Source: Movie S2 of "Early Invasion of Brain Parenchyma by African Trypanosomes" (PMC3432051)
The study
The authors infect mice with fluorescent African trypanosomes and image the living cerebral cortex through a cranial window by confocal microscopy, to examine how the parasites relate to small brain vessels and surrounding tissue at different times after infection.

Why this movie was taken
It belongs to the day 1 observations. An anaesthetised adult female C57Bl/6 mouse was imaged 24 h after intravenous infection with 10^6 bloodstream forms of Trypanosoma brucei brucei 90-13 expressing mOrange (red). Injected Alexa 647-conjugated albumin marks the vascular lumen (shown in green); blood cells exclude it and look dark. Injected Hoechst 33342 (blue) stains DNA: nuclei of host cells and, in the parasite, nucleus and kinetoplast (small mitochondrial DNA body). Single panel. The printed clock runs from 0.00 to 110.84 s over 69 frames, about 1.6 s apart if evenly spaced. Scale bar 20 µm according to the matching figure.

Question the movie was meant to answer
Where is the trypanosome relative to the vessel lumen, how does it behave over time, and what does its DNA staining indicate about its state?

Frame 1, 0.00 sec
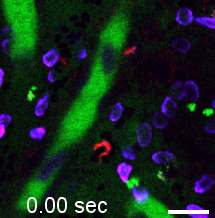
The system is the mouse cortical microcirculation and the tissue it supplies. Brain endothelial cells, sealed by tight junctions and backed by basement membranes, pericytes and astrocyte endfeet, normally keep albumin and cells in the blood. *Trypanosoma brucei* is an extracellular parasite that swims by beating a flagellum attached along its body and free at the anterior tip. The experiment asks whether it can already be outside the vessels 24 h after infection, and in what condition.

Labelled albumin fills the vessel lumens, while an mOrange trypanosome lies curled about 8 µm beyond the nearest lumen edge, among host nuclei. In this plane it is therefore extravascular, although perivascular space, meninges and deeper parenchyma cannot be told apart. Its thin tail is probably the free flagellum, marking the anterior. Hoechst shows about four spots along the body: two small ones toward the posterior, then two larger ones. If these are two kinetoplasts followed by two nuclei, the cell has replicated and segregated its DNA but not yet completed cytokinesis; later frames must confirm that count. The dark pockets within its curl exclude albumin. Similar rounded or flattened pockets, about 3–5 µm across, cluster elsewhere outside the vessels with no parasite among them, so parasites need not create them; extravasated red cells would fit. Smaller mOrange profiles elsewhere may be other parasites cut by the plane. Motility cannot be judged from one frame.

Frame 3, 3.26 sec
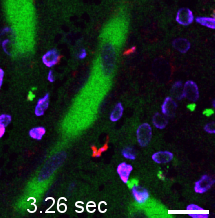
The trypanosome is alive and bending actively in the tissue, but it makes little net progress. Within 1.63 s its curl opens and the thin anterior end swings from one side of the body to the other, a sweep of more than 10 µm. By 3.26 s the body has folded into a sharp V, while the blunt posterior stays almost in place. Neighbouring host nuclei hold still, so the parasite's own flagellum, not tissue motion, probably drives this; individual beats are too fast for this sampling. The body remains clear of the albumin-filled lumen. The dark pocket persists where it withdrew, suggesting confinement within a local gap, though what fills or bounds it is unknown.

Four Hoechst spots again lie along the body in the same sequence, strengthening the two-kinetoplast, two-nucleus reading. Dividing bloodstream forms elsewhere typically keep both kinetoplasts posterior to both nuclei. The thin mOrange profile beside a nucleus across the vessel also shifts, so it may be another motile parasite.

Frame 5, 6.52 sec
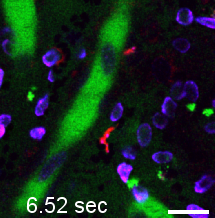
The trypanosome now converts bending into forward movement, advancing with its thin flagellar tip leading. By 4.89 s its front half has straightened, while the posterior points toward the vessel. By 6.52 s the body is extended and both presumed nuclei have shifted roughly 7 µm toward the nearest host nucleus in 3.26 s, with the posterior swinging around behind. This weakens the earlier idea that it was confined to one gap. Its front half now lies where a round dark pocket stood at 0.00 s; by 4.89 s that pocket had shifted about 3–4 µm toward the vessel. The parasite is therefore probably shouldering aside a discrete, albumin-excluding body. It still stays outside the lumen.

The extended body gives the clearest DNA count yet: two small Hoechst spots toward the posterior, then two larger ones. This supports two kinetoplasts and two nuclei in a late-dividing cell that still swims; no cleavage furrow is visible.

Across the vessel, the faint mOrange profile changes from a short stub to an arc around the host nucleus, strengthening the case for a second motile parasite.

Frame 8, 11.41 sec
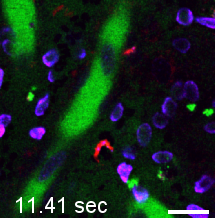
The trypanosome turns back on itself, so its forward swim becomes a local reorientation. By 8.15 s its thin anterior end has swung toward the vessel. By 9.78 s the body has arched and the tip points away from the nucleus it had approached, an orientation kept at 11.41 s. Flagellar bending probably steers this turn; whether the cell met an obstacle is unknown. The place its front half held at 6.52 s is dark again by 9.78–11.41 s, just as it was at 0.00 s. The displaced pocket has therefore probably slid back, which fits a movable, albumin-excluding body better than a space newly opened by the parasite. The parasite remains outside the albumin-filled lumen.

The arched body again shows two small Hoechst spots toward the posterior and two larger ones ahead, so the two-kinetoplast, two-nucleus count survives a new posture, still without a visible furrow.

Across the vessel, the mOrange profile leaves its host nucleus and a wavy one appears about 16 µm away within 1.63 s. If they are the same cell, that parasite swam at nearly 10 µm/s. The short profile on the nearer side stays put.

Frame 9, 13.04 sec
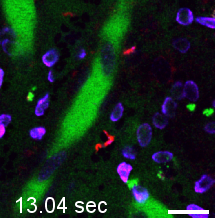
The trypanosome refolds rather than travels. Its posterior swings about 11 µm to point toward the vessel, while the middle of the body barely moves and the thin anterior tip shifts about 5 µm, now behind a tight hook. A bend near mid-body together with a sharp anterior curve is what a flagellum attached along the cell would produce. The parasite stays outside the albumin-filled lumen.

Two small Hoechst spots ride with the posterior at unchanged spacing, supporting their identity as kinetoplasts. One nucleus is bright, and the second probably lies in the dim gap ahead of it. The gap is more likely body dipping out of the plane than division, because *T. brucei* cleaves lengthwise.

The dark space under the arch has become separate rounded pockets about 4 µm across, so the parasite may be displacing albumin-excluding cells as well as opening space. Their identity is unresolved.

Across the vessel, the mOrange profile shifts about 5 µm and changes shape, consistent with continued swimming.

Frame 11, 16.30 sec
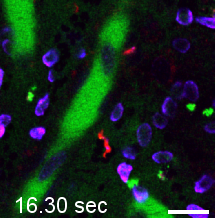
The trypanosome stays lively without leaving its site, refolding into a bracket and then partly straightening. The thin end traced as anterior sweeps away from the vessel by about 6 µm in the last 1.63 s. The opposite end stays near the vessel but outside its lumen, so flagellar work again yields shape change rather than travel.

As the folded front half withdraws, separate dark pockets join into a larger space along the body. This fits deformable, albumin-excluding material, perhaps blood cells, being displaced. Similar pockets lie near the second parasite, but a slight focal shift, suggested by the altered vessel outlines, could contribute.

Only about three Hoechst spots are distinct now, so this posture does not independently confirm two kinetoplasts and two nuclei. An orange patch near the presumed posterior may be endocytosed albumin, but is unproven.

Across the vessel, the second mOrange profile moves about 5 µm and rotates. The short profile beside the vessel remains still.

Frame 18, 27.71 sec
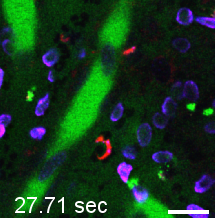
The trypanosome keeps tumbling in one small territory, reversing its bend repeatedly with little net travel. Its body arches away from the vessel until 21.19 s, faces the other way by 22.82 s, holds a C open away from the vessel at 24.45–26.08 s, then flips back within 1.63 s. Vigorous flagellar work without displacement over 11 s revives the idea of local confinement, although frequent tumbling alone could explain it. Neighbouring nuclei hold still and the parasite stays outside the lumen.

The dark space changes sides with the body. The parasite now wraps a rounded pocket about 5 µm across, consistent with a deformable, albumin-excluding cell that it pushes around. The albumin channel brightens abruptly at 27.71 s, but by nearly the same amount in lumen, tissue and dark pockets, so this is stray signal rather than leakage.

Four Hoechst spots are distinct again: two small toward the presumed posterior, then two larger. The two-kinetoplast, two-nucleus reading is therefore restored, with no clear furrow.

Across the vessel, the second mOrange profile moves about 16 µm overall to curl among similar pockets, while the short profile beside the vessel stays still.

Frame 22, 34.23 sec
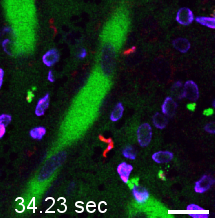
The trypanosome holds its site but changes its bend, opening the C into a zigzag wave. Several curves along one body are what a bending wave in an attached flagellum would produce. The two larger Hoechst spots, read as nuclei, shift only about 1–2 µm overall, and the posterior stays about 6 µm outside the lumen. The middle and the anterior both dim at 29.34 s, so the cell probably also twists through depth. The field-wide rise in the albumin channel fades by 34.23 s, leaving no lasting leakage.

Rounded dark pockets about 4–5 µm across sit in its bends. They lack Hoechst, which fits extravasated red cells, though fluid-filled or tissue spaces remain possible. The two nuclei stay clear, but the kinetoplasts are not distinctly resolved now. An orange spot recurs 2–3 µm from the posterior end. All endosomes lie between nucleus and flagellar pocket in *T. brucei* [PMC8377397], so albumin uptake is favoured but unproven.

Across the vessel, the second parasite moves roughly 12 µm toward the neighbouring vessel by 30.97 s, pauses for one interval, then straightens into a wave and turns back about 5 µm. The pockets it left persist, so its body was not holding them open.

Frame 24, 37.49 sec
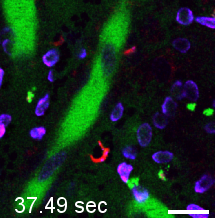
The trypanosome makes a short forward step, then reshapes in place. By 35.86 s its zigzag has become a C open toward the vessel: the thin anterior end has swept about 7 µm toward the vessel and both nuclei have moved about 6 µm. They then barely move as the folded posterior straightens into a slim arm. An attached, beating flagellum would explain how the body advances and bends together, and the cell stays outside the lumen.

That arm gives one of the clearest DNA maps so far: two small Hoechst spots about 3 µm apart, then two larger ones in the thicker body. This strongly supports two segregated kinetoplasts behind two nuclei, before cytokinesis. The abrupt narrowing is probably fold or tilt rather than a lengthwise furrow.

The C encloses a dark pocket about 5 µm across, while dark space persists where the body lay.

Across the vessel, the second parasite continues back toward the pocket cluster, covering about 9 µm beside its first host nucleus and then 4 µm away from it. The short profile does not travel.

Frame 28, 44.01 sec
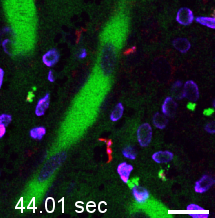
The trypanosome reverses its bend again, swinging its front half away from the vessel while its posterior end keeps pointing toward it. The C unfolds by 40.75 s, crumples into a zigzag at 42.38 s, then straightens ahead of a sharp posterior bend. Its anterior tip has shifted about 9 µm and both nuclei about 5 µm, opposite to the earlier forward step, so flagellar work still yields little net travel. It remains outside the lumen.

The two nuclei ride with the bending body, about 5 µm apart at 39.12 s, under 3 µm when it crumples and 4 µm once it straightens. At 44.01 s one kinetoplast spot is clear, the other fainter near the posterior tip. The waist between the nuclei is probably twist or tilt, since *T. brucei* cleaves lengthwise. The posterior orange patch recurs at 39.12–40.75 s, modestly favouring albumin uptake.

The body now occupies part of the formerly dark space. The space it vacated is lobed, with faint albumin at its centre, which fits several clustered, albumin-excluding cells.

Across the vessel, the second parasite nearly disappears at 40.75 s, then reappears about 10 µm away among dark pockets, so it probably swam through another depth.

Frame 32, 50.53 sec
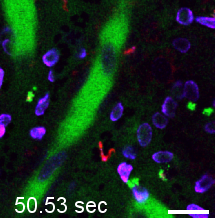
The trypanosome keeps reversing its posture within the same site, with both ends taking part. The end traced as posterior flicks about 5 µm away from the vessel by 45.64 s and back by 47.27 s. The cell then holds a zigzag through 48.90 s before folding into a V, with its thin anterior swinging about 6 µm. It remains outside the lumen.

The V again carries four Hoechst spots in order. In the straight posterior arm a faint spot near the tip and a sharper one lie about 3 µm apart, the usual kinetoplast spacing. A dimmer third spot follows about 2.5 µm further on, then a bright one at the fold. The dim third spot is probably the posterior nucleus partly out of plane, so this pose also fits two kinetoplasts and two nuclei.

The body crosses part of the formerly dark space, while lobed dark pockets appear where its posterior had been, again consistent with displaced, albumin-excluding cells.

Across the vessel, the second parasite stretches, almost vanishes at 47.27 s, then reappears beyond the pocket cluster, roughly 15 µm from its start. The pockets persist, so they do not depend on its presence. The short profile stays put.

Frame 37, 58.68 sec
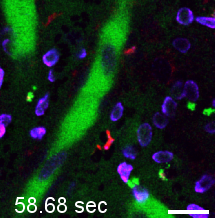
The trypanosome alternates between opposing bends and gains only about 5 µm. It arches away from the vessel at 52.16 s, forms a U by 53.79 s, bows toward the vessel through 57.05 s, then flips back within 1.63 s. The thin anterior flagellum swings about 10 µm in that last flip, consistent with vigorous beating and twisting. The cell stays outside the lumen.

The anterior now looks detached, but faint mOrange bridges the gap and the front piece shows no Hoechst spot. The middle has therefore probably dipped out of plane; a lengthwise-dividing cell would not shed a DNA-free tip. The U showed two large spots, again supporting two nuclei, but only about three spots are distinct now.

Rounded dark pockets persist and rearrange around the body, still fitting deformable, albumin-excluding cells. Brief dark streaks within the lumen are probably blood cells passing in flow, unlike the lingering pockets outside.

Across the vessel, the second parasite reorients and shifts about 9 µm toward the neighbouring vessel; the short profile does not travel.

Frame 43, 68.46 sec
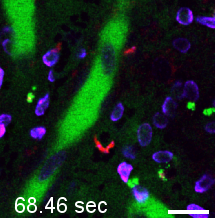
The trypanosome is still one intact cell, bending vigorously around the same spot. By 60.31 s its separated front piece has rejoined the body, confirming that the gap came from leaving the focal plane, not from cleavage. The cell crumples into a zigzag at 63.57 s, wraps a dark pocket in a C by 65.20 s, then opens into a V in the last 1.63 s. In that step its anterior tip swings about 5 µm and its posterior about 7 µm, with little net travel and no entry into the lumen.

The V shows four Hoechst spots: two small ones about 3 µm apart in the posterior arm, then two larger ones about 4 µm apart. This again supports two kinetoplasts and two nuclei. Cytokinesis elsewhere takes far longer than this recording, so the absence of a furrow is uninformative.

The wrapped pocket stays in place as the parasite moves around it, fitting a discrete albumin-excluding body, perhaps a red cell.

Across the vessel, the second parasite writhes until 65.20 s, then probably swims roughly 9 µm to a host nucleus within 1.63 s.

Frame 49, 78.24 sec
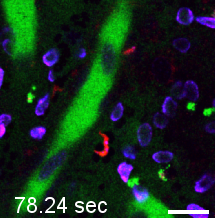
The trypanosome keeps recoiling within its site instead of leaving it. It folds into a hook at 70.09 s, passes through a zigzag and another hook by 74.98 s, then opens into a C facing the vessel. Its posterior ends about 10 µm from where it began, while the nuclei shift only about 4 µm. The front piece looks detached at 71.72 and 76.61 s but rejoins each time, again fitting an attached flagellum that twists the body through depth. The cell remains outside the lumen.

The C gives another clear four-spot Hoechst map: two small spots about 3 µm apart in the posterior arm, then two larger ones about 3.5 µm apart, still fitting two kinetoplasts and two nuclei.

Several separate, rounded, Hoechst-negative pockets now surround the body, favouring clustered red cells over one continuous gap, though this is unproven.

Across the vessel, the second parasite lingers at its host nucleus until 71.72 s, then probably swims about 10 µm in 1.63 s. It pauses, then continues toward another nucleus, about 20 µm overall, showing that longer travel is possible here.

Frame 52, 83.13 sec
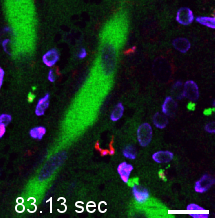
The trypanosome reverses its bend again, turning the C that faced the vessel into a U that opens along it, without leaving its site. It zigzags through 79.87 and 81.50 s with its posterior end nearly still, then flicks that end about 7 µm within 1.63 s as the thin anterior reappears on the opposite arm. The posterior nucleus shifts only about 2 µm overall and the anterior one about 5 µm, so flagellar work again goes mainly into reshaping. The cell stays outside the lumen.

The U lays four Hoechst spots apart in one continuous body: two small ones in the posterior arm, about 2.5–3 µm apart, then two larger ones about 3 µm apart. Chance overlap of spots is now unlikely, strongly supporting two kinetoplasts and two nuclei.

Dark pockets now fill the U and persist beneath it, again fitting displaced, albumin-excluding bodies.

Across the vessel, the faint second parasite lingers until 81.50 s, then probably swims about 10 µm to a small host nucleus. The short profile beside the vessel does not travel.

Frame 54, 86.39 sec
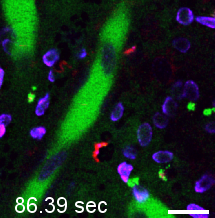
The trypanosome inverts its curve once more, from a U opening along the vessel to a C opening away from it, and still stays outside the lumen. By 84.76 s it has folded into a V, with its thin anterior swept around to the lower arm. By 86.39 s its posterior arm has swung about 4–5 µm away from the vessel, while the nuclei shift about 4 and 7 µm, mostly toward it. The attached flagellum probably drives this by bending and rotating the body together.

The two nuclei remain about 3 µm apart, but only one weaker Hoechst spot is visible behind them, so this pose does not confirm two kinetoplasts. The orange patch recurs near the posterior tip, modestly favouring albumin uptake.

The C encloses a lobed, albumin-excluding space about 7–8 µm across, beside a separate round pocket, again fitting clustered deformable cells.

Across the vessel, the second parasite moves about 4 µm from its small host nucleus and lengthens into a wave. The short profile stays put. Hairline mOrange streaks in both lumens might be flow-borne parasites crossing the scan, or noise.

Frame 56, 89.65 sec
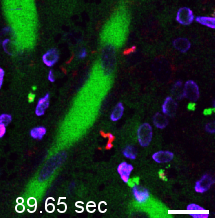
The trypanosome flips its curve across its own site, from a C opening away from the vessel to one opening toward it, and still remains outside the lumen. By 88.02 s the posterior arm has extended into a wave while both nuclei shift only about 2–3 µm. They then jump about 5 µm in the last 1.63 s as that arm swings toward the vessel, consistent with bursts of flagellar bending and twisting. A DNA-free front piece again looks separate, probably because the body between dips out of plane.

The extended arm at 88.02 s lays out four Hoechst spots: two small ones about 3 µm apart, one at the posterior tip, then two larger ones. This again supports two kinetoplasts and two nuclei. At 89.65 s both nuclei stay bright, nearly 5 µm apart, but neither kinetoplast is distinct. The orange patch recurs in this arm.

The round pocket beside the parasite at 88.02 s has a paler centre, as a biconcave red cell seen face-on would. The parasite lies there by 89.65 s, and dark pockets appear inside its curve and beneath it, again fitting displaced, albumin-excluding bodies.

Across the vessel, the second parasite undulates and shifts only a few micrometres; a slight focal change may contribute to its broken outline. The short profile stays put, with a Hoechst spot at one end.

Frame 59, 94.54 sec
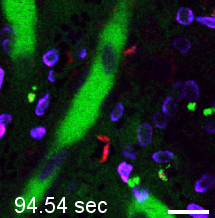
The trypanosome briefly folds up, then uncoils and advances a few micrometres with its anterior leading, still outside the lumen. At 91.28 s the body is a tight hook. By 92.91 s it has reopened as a zigzag, and by 94.54 s its front half is a straight arm with a hooked, thin tip. Both nuclei end about 4–5 µm ahead of their starting positions and the anterior tip about 6 µm, a modest net advance from flagellar bending.

The body now runs through what had been a cluster of dark pockets, leaving dark space on both sides, so the parasite probably parts albumin-excluding material and swims between it.

The zigzag at 92.91 s shows all four Hoechst spots, two small ones in the posterior arm and then two larger, again fitting two kinetoplasts and two nuclei. At 94.54 s a spot near the posterior tip and the front nucleus remain clear, while the middle pair fades at the pale waist. Tilt out of plane would dim body and DNA together, whereas cleavage would not.

Across the vessel, the second parasite writhes beside dark pockets within a few micrometres. The short profile does not move.

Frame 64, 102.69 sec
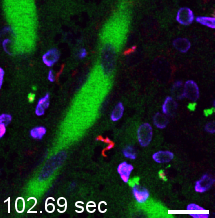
The trypanosome loses its short advance and goes back to rocking on the spot, so flagellar work again yields little net travel. Its posterior swings about 6 µm away from the vessel by 96.17 s, back by 97.80 s, away again by 99.43 s, then returns. Repeated opposing poses fit a bending, rotating cell sampled too slowly to resolve its beats. The anterior nucleus ends about 3 µm and the anterior tip about 4 µm behind their 94.54 s positions, with the cell still outside the lumen.

The pale waist at 94.54 s has become continuous body, supporting tilt over cleavage. Four Hoechst spots are again in order: two small ones about 2.5–3 µm apart in the posterior arm, then two larger ones about 3.5 µm apart, fitting two kinetoplasts and two nuclei.

The ground vacated by the front half remains dark and lobed, fitting clustered albumin-excluding bodies or lingering spaces.

Across the vessel, the second parasite moves about 9 µm toward a small host nucleus and stretches alongside it, leaving dark pockets behind. The short profile stays in place and only flickers in brightness from frame to frame, so it shows no sign of swimming.

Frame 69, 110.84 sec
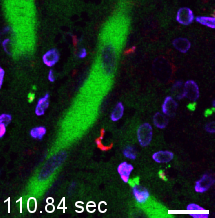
The trypanosome ends as it began, alive, bending vigorously and outside the lumen. It opens into a C facing the vessel by 105.95 s and largely holds it through 107.58 s. After a crumpled pose, it flips within 1.63 s into a C opening away from the vessel. The thin anterior swings about 12 µm in that flip, while both nuclei end only about 3–5 µm from their 102.69 s positions, so flagellar work still brings little net travel.

The final C again shows four Hoechst spots: two small ones about 3 µm apart in the posterior arm, the hindmost faint, then two larger ones about 4 µm apart. This recurring order strongly supports two kinetoplasts and two nuclei: a cell probably committed to division, with no furrow seen.

The C embraces a rounded dark pocket about 5 µm across, and lobed ones fill the vacated side, consistent with displaced red cells, still unproven.

Across the vessel, the second parasite retreats about 5 µm by 105.95 s, then reverses. It probably swims about 10 µm past its small host nucleus in 1.63 s and, by the end, about 12 µm further into the pocket cluster.

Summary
Brain endothelium normally keeps blood cells and albumin inside the vessels. *T. brucei* swims by beating a flagellum attached along its body. Here, 24 h after infection, an mOrange trypanosome lies outside an albumin-filled lumen and stays roughly 4–10 µm from its edge throughout. It bends vigorously while neighbouring host nuclei hold still, so its own flagellum probably drives the motion. It advances about 7 µm by 6.52 s, turns back by 11.41 s, then repeatedly reverses its curve with little net travel; its centre stays within about 6 µm of its mean position. Another short advance, at 91.28–94.54 s, is lost by 102.69 s. Apparent breaks in the body, as at 58.68 s, rejoin, which fits twisting through the focal plane. Its best poses show two small posterior Hoechst spots followed by two larger ones, probably two kinetoplasts and two nuclei. No furrow appears by 110.84 s. Across the vessel, a fainter mOrange parasite roams farther, with pauses, while a short mOrange profile beside the vessel never moves. Dark, albumin-excluding pockets lie in several fixed clusters; those around the main parasite are pushed about as it moves. A field-wide rise in the albumin channel at 27.71–32.60 s also brightens the dark pockets and passes, so it is not leakage.

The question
The movie answers this partly. The trypanosome is outside the neighbouring lumen in every frame, but one optical plane cannot separate parenchyma from perivascular or meningeal space, nor show how it left the blood. It is alive and motile, mostly reorienting on the spot (0.00, 16.30, 50.53, 83.13 and 110.84 s). Its DNA strongly suggests two kinetoplasts and two nuclei, best seen at 37.49, 68.46, 83.13 and 88.02 s and again at 110.84 s. From other work, that marks a late-dividing cell before cytokinesis completes. The movie shows neither cleavage nor daughters, and cannot tell whether replication began inside or outside the vessel.

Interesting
1. The Hoechst-negative pockets are rounded or flattened, about 3–5 µm across, and one shows a paler centre (86.39–88.02 s), as red cells would. They also cluster where no parasite is seen. If they are red cells from a small bleed, vessel damage, including surgical damage, might have let parasites out. In mice imaged through thinned skull, extravascular trypanosomes appeared in the meninges from about day 11, essentially confined to the dura; early parenchymal invasion was not confirmed except once, when the skull was accidentally penetrated [PMC4400075]. Confidence is moderate for red cells, low for the route. Label red cells beforehand, take z-stacks that locate the meninges, and compare uninfected and thinned-skull windows.

2. Albumin signal also appears as diffuse haze and bright clumps outside the vessels, some beside host nuclei (0.00 s). The pockets are almost black within the haze, so much of it is probably in the plane rather than out-of-focus light. It does not rise lastingly over 110 s, so any leakage came earlier. The clumps might be macrophages that took up albumin. Confidence is moderate for the haze, low for cell identity. Use macrophage reporters, graded tracer sizes and uninfected controls.

3. The second parasite probably makes jumps of about 8–16 µm per 1.63 s, while the main one stays local. Elsewhere, trypanosomes in the final stage of division, with two opposing flagella, tumble, and closely spaced obstacles trigger reversed beating [PMC3499580]. Division stage or local crowding might therefore limit the main cell. Confidence is moderate for the difference, low for the cause, with two cells and uncertain frame-to-frame tracking. Use fast volumetric tracking of many parasites, scoring DNA content and labelling extracellular space.

